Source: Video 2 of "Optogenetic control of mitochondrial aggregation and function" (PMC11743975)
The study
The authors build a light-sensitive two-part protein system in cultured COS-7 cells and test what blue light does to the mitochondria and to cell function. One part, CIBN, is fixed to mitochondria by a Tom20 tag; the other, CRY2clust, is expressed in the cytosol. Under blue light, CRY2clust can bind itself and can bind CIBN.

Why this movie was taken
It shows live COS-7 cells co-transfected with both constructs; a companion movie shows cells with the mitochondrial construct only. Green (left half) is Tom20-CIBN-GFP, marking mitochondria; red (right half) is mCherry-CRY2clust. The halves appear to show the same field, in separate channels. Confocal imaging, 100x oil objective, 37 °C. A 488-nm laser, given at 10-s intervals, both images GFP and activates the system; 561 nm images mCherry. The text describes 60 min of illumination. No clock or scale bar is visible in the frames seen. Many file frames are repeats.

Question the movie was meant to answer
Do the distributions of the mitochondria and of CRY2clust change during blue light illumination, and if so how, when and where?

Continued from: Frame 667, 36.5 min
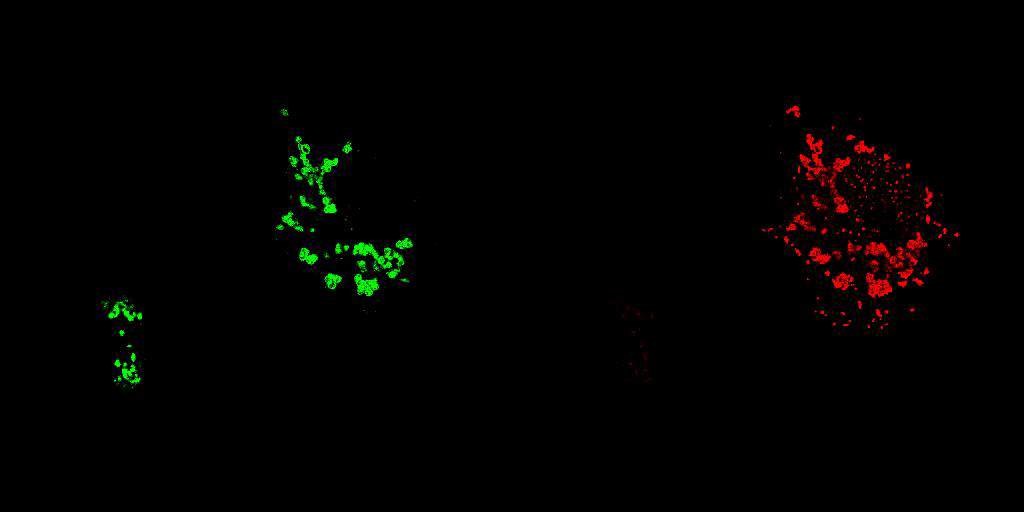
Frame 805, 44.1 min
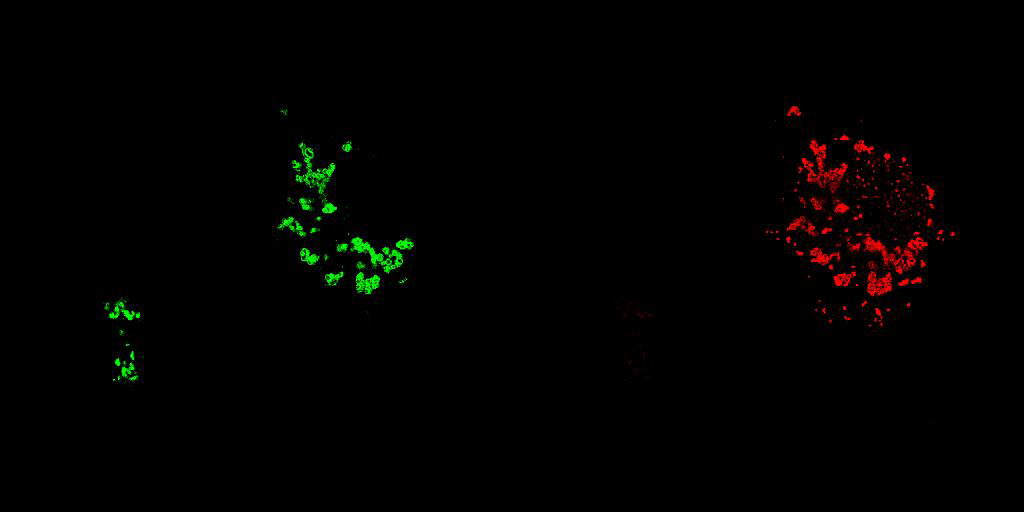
The coated mitochondria consolidate in the lower group while the upper group moves inward and keeps making and losing contacts. From about 40 min, the mass along the edge of the probable nucleus extends down to the former rosette, and the two stay joined. The rosette's arc fills in as a cluster of abutting bodies, and CRY2clust follows both changes. Here and in the central clump, Tom20-CIBN still outlines individual rings, so neighbouring outer membranes probably adhere without fusing, as a tether would produce, or are simply crowded together.

In the upper group, bodies pack into the fork by about 39 min and stay there. The link from the fork to the dense clump below breaks, reconnects around 40 to 41.5 min, then fades almost completely. CRY2clust dims along it too, so either a weak tether or drift out of focus could explain the loss. The dense clump beneath it survives, though smaller.

The two main groups do not touch, but their centres come closer by about 8%, as the upper group shifts toward the nucleus and the lower one. Nuclear CRY2clust puncta become somewhat sparser and dimmer but stay fine. The low expresser's mitochondria keep two groups but dim and occupy a slightly smaller area.

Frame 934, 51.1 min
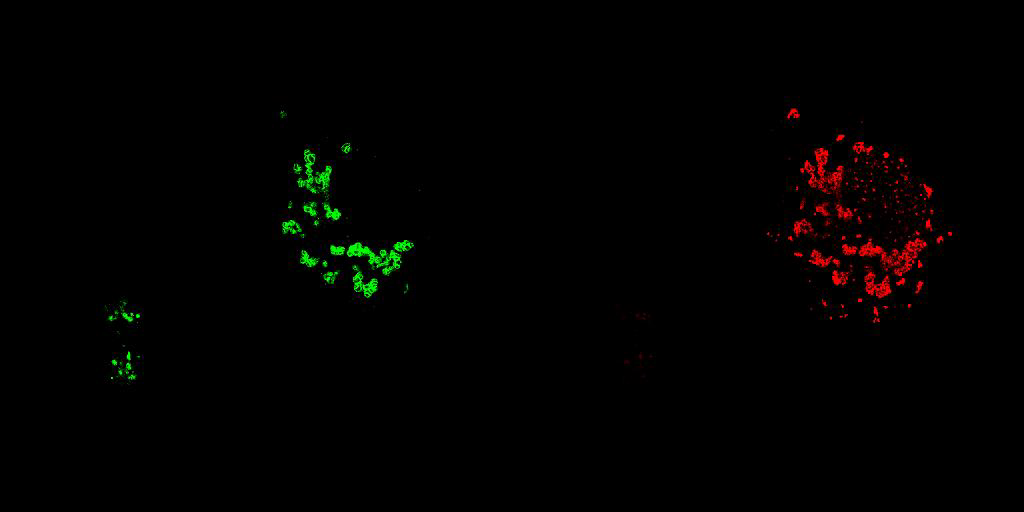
The coated mitochondria keep remodelling by folding and forming contacts with near neighbours. In the lower group, the separate body beside the mass along the probable nucleus closes its gap and abuts it by about 50 min, extending the row, and CRY2clust marks the new contact. The central clump, which I called the most durable gathering, instead opens a notch and becomes fork-like by the end, so even its packing is flexible.

At the outer edge of the upper group, an elongated chain folds into a compact, ring-like cluster between about 47.6 and 51 min, with CRY2clust keeping the same outline. The link from the fork to the dense clump reappears around 48.8 min, then fades again in both signals. Such repeated return favours a link moving through the focal plane over repeated breakage. The clump below becomes two-lobed.

Nuclear puncta stay fine. The main groups remain separate, although their centres approach by a further 5%. The low expresser's mitochondria lose over 40% of their Tom20-CIBN signal, from bleaching, focus or both, and their labelled field narrows; whether they also gather cannot be separated from this fading.

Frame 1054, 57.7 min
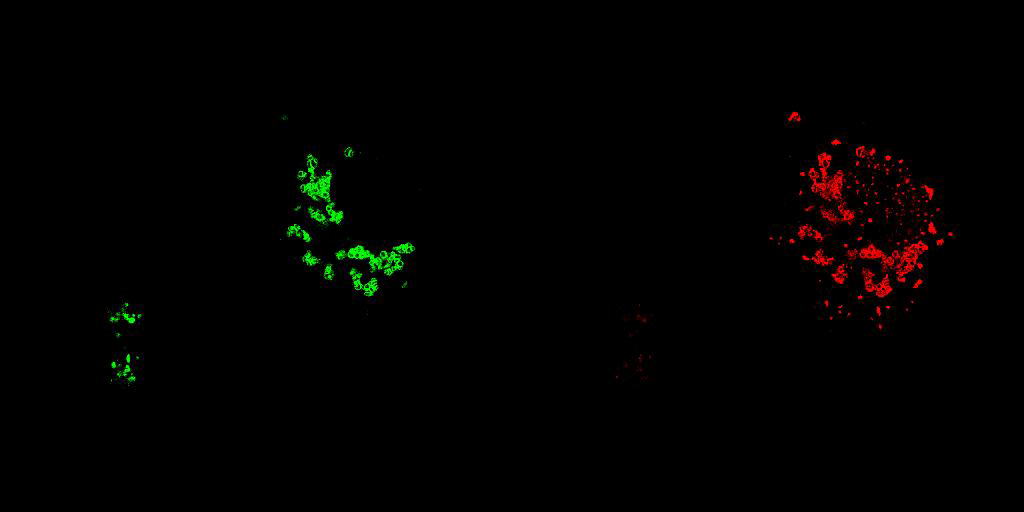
The coated mitochondria in the upper group pack more tightly, while looser contacts elsewhere still reverse. Bodies in the fork fill its open centre between about 53 and 55.5 min and then hold as a dense mass of abutting rings. CRY2clust concentrates in the same shape, and the persisting outlines again suggest adhesion or crowding without fusion. Just below, the two-lobed clump and its neighbour draw together by about 56.6 min, and a ring-shaped body brings them close to the mass above, so the upper group is becoming more continuous and its centre moves nearer the lower group.

The ring-like cluster at the outer edge unfolds from about 54 min into an elongated, partly divided chain, so its folding was temporary. In the lower group, the mass along the probable nucleus stays joined to the rosette, but the body that had abutted its end shrinks and dims by 57.7 min, through tilting, focus or loosening.

Nuclear puncta stay fine. After nearly an hour, the main groups are still separate. The low expresser's Tom20-CIBN signal recovers slightly, so part of its earlier dimming was probably focus, and its faint CRY2clust on mitochondria roughly doubles, showing continued or newly visible recruitment without obvious new clumps.

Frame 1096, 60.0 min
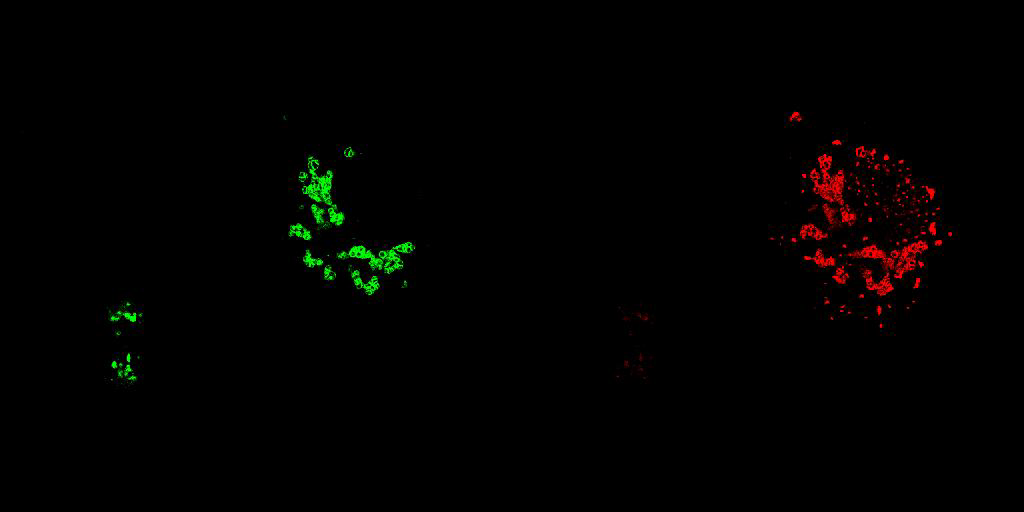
The coated mitochondria keep tightening contacts with near neighbours as the hour of illumination ends. In the upper group, the dense mass extends a tapered tail toward the clump below, while that clump's left lobe lengthens upward, so from about 58.5 min only a narrow gap separates them. CRY2clust follows both changes. The partly divided chain at the group's outer edge draws back into one compact cluster of abutting rings by about 58.8 min and holds, again showing reversible folding. In the lower group, the small body at the end of the row stretches toward the mass along the probable nucleus and regains contact by 60 min, so its earlier dimming was probably tilt or focus.

Nuclear puncta remain small. Overall, CRY2clust redistributed within seconds, whereas the mitochondria packed over tens of minutes: their spread about the common centre is now about a quarter smaller than at the start, and the main groups are closer, though still separate. This fits flexible bridging, but the CRY2clust footprint has shrunk by over a third and the low expresser's fading mitochondrial field has narrowed too. Cell retraction or light stress could therefore account for part of the gathering, and this movie does not prove that CRY2clust caused it.

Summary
Blue light lets CRY2clust self-associate and bind CIBN on the outer mitochondrial membrane, so its oligomers could bridge neighbouring mitochondria. At 0.0 min CRY2clust was diffuse, and the mitochondria were already fragments and clumps. By 0.2 min CRY2clust had collapsed into puncta and coated the mitochondria. It then kept shifting toward them: its share on or beside mitochondria rose from about 30% at 0.5 min to about 60% by 31 min, then levelled off. Cytoplasmic clusters became several-fold fewer while growing little on average, so capture by mitochondria and loss from the section or by bleaching probably matter as well as merging. Irregular, rod-like shapes suggest sticky, solid-like aggregates. Puncta over the probable nucleus stayed fine.

Mitochondria responded over tens of minutes. Contacts formed, folded and loosened throughout, and the overall field changed little until about 27 min. It then narrowed steadily, with the lower row joining after 40 min and the upper mass filling in at 53–55.5 min. By 60 min the spread was about a quarter smaller and the centres of the two groups were closer, but the groups had not merged. Separate ring outlines suggest adhesion or crowding without fusion.

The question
Yes, both distributions change. CRY2clust changes first, from diffuse to clustered and mitochondria-associated throughout the cell (0.0 to 0.2 min). Mitochondria follow slowly, packing beside the probable nucleus into a narrower arc (compare 0.0, 27.5, 36.5 and 60.0 min), with individual contacts reversing.

The companion cell with Tom20-CIBN alone is a useful contrast: its mitochondria begin as longer tubules and rods, some thicken or join beside the nucleus, but their field does not narrow. That supports a role for CRY2clust. It is one cell, with no clock visible and a different starting shape, so it does not establish cause. Focus drift, fading signal and one optical section add uncertainty.

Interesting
1. The area containing CRY2clust shrinks by over a third from 0.5 to 60 min, and clusters in the side protrusions move inward from the first minutes. The cell is probably retracting, which could itself crowd mitochondria. The low expresser's field narrows even earlier, mostly in the first 12 min, though its signal also falls by about three quarters over the hour. Light stress could link the two. A membrane marker, and illuminated cells carrying binding-dead CRY2clust, would test this.

2. Mitochondria increasingly appear as rings, some with a dividing bar. They may be rounded or swollen, or fading GFP may reveal rims hidden by earlier saturation. Confidence in the rings is high, but in swelling low. Matrix and membrane-potential dyes, with unsaturated z-stacks, would separate these; photoactivatable matrix GFP would test whether abutting mitochondria fuse.

3. Faint CRY2clust spots appear on the low expresser's mitochondria only after the first light, and strengthen late while its GFP is far below its start, so channel bleed-through is unlikely. Clear new clumps are not evident, so gathering may need a higher dose, even though CRY2clust itself clusters efficiently at low expression in other work (PMC5482817). Measuring clumping across many expression levels would test this.

4. Fine nuclear puncta were not a general feature elsewhere: in HeLa cells given 1 s of light, CRY2clust clusters had similar sizes in nucleus and cytoplasm (PMC5482817). Here repeated light may let slower chromatin-limited coarsening show; simulations predict such slowing (PMC8613291). A nuclear dye and cluster tracking would test it.

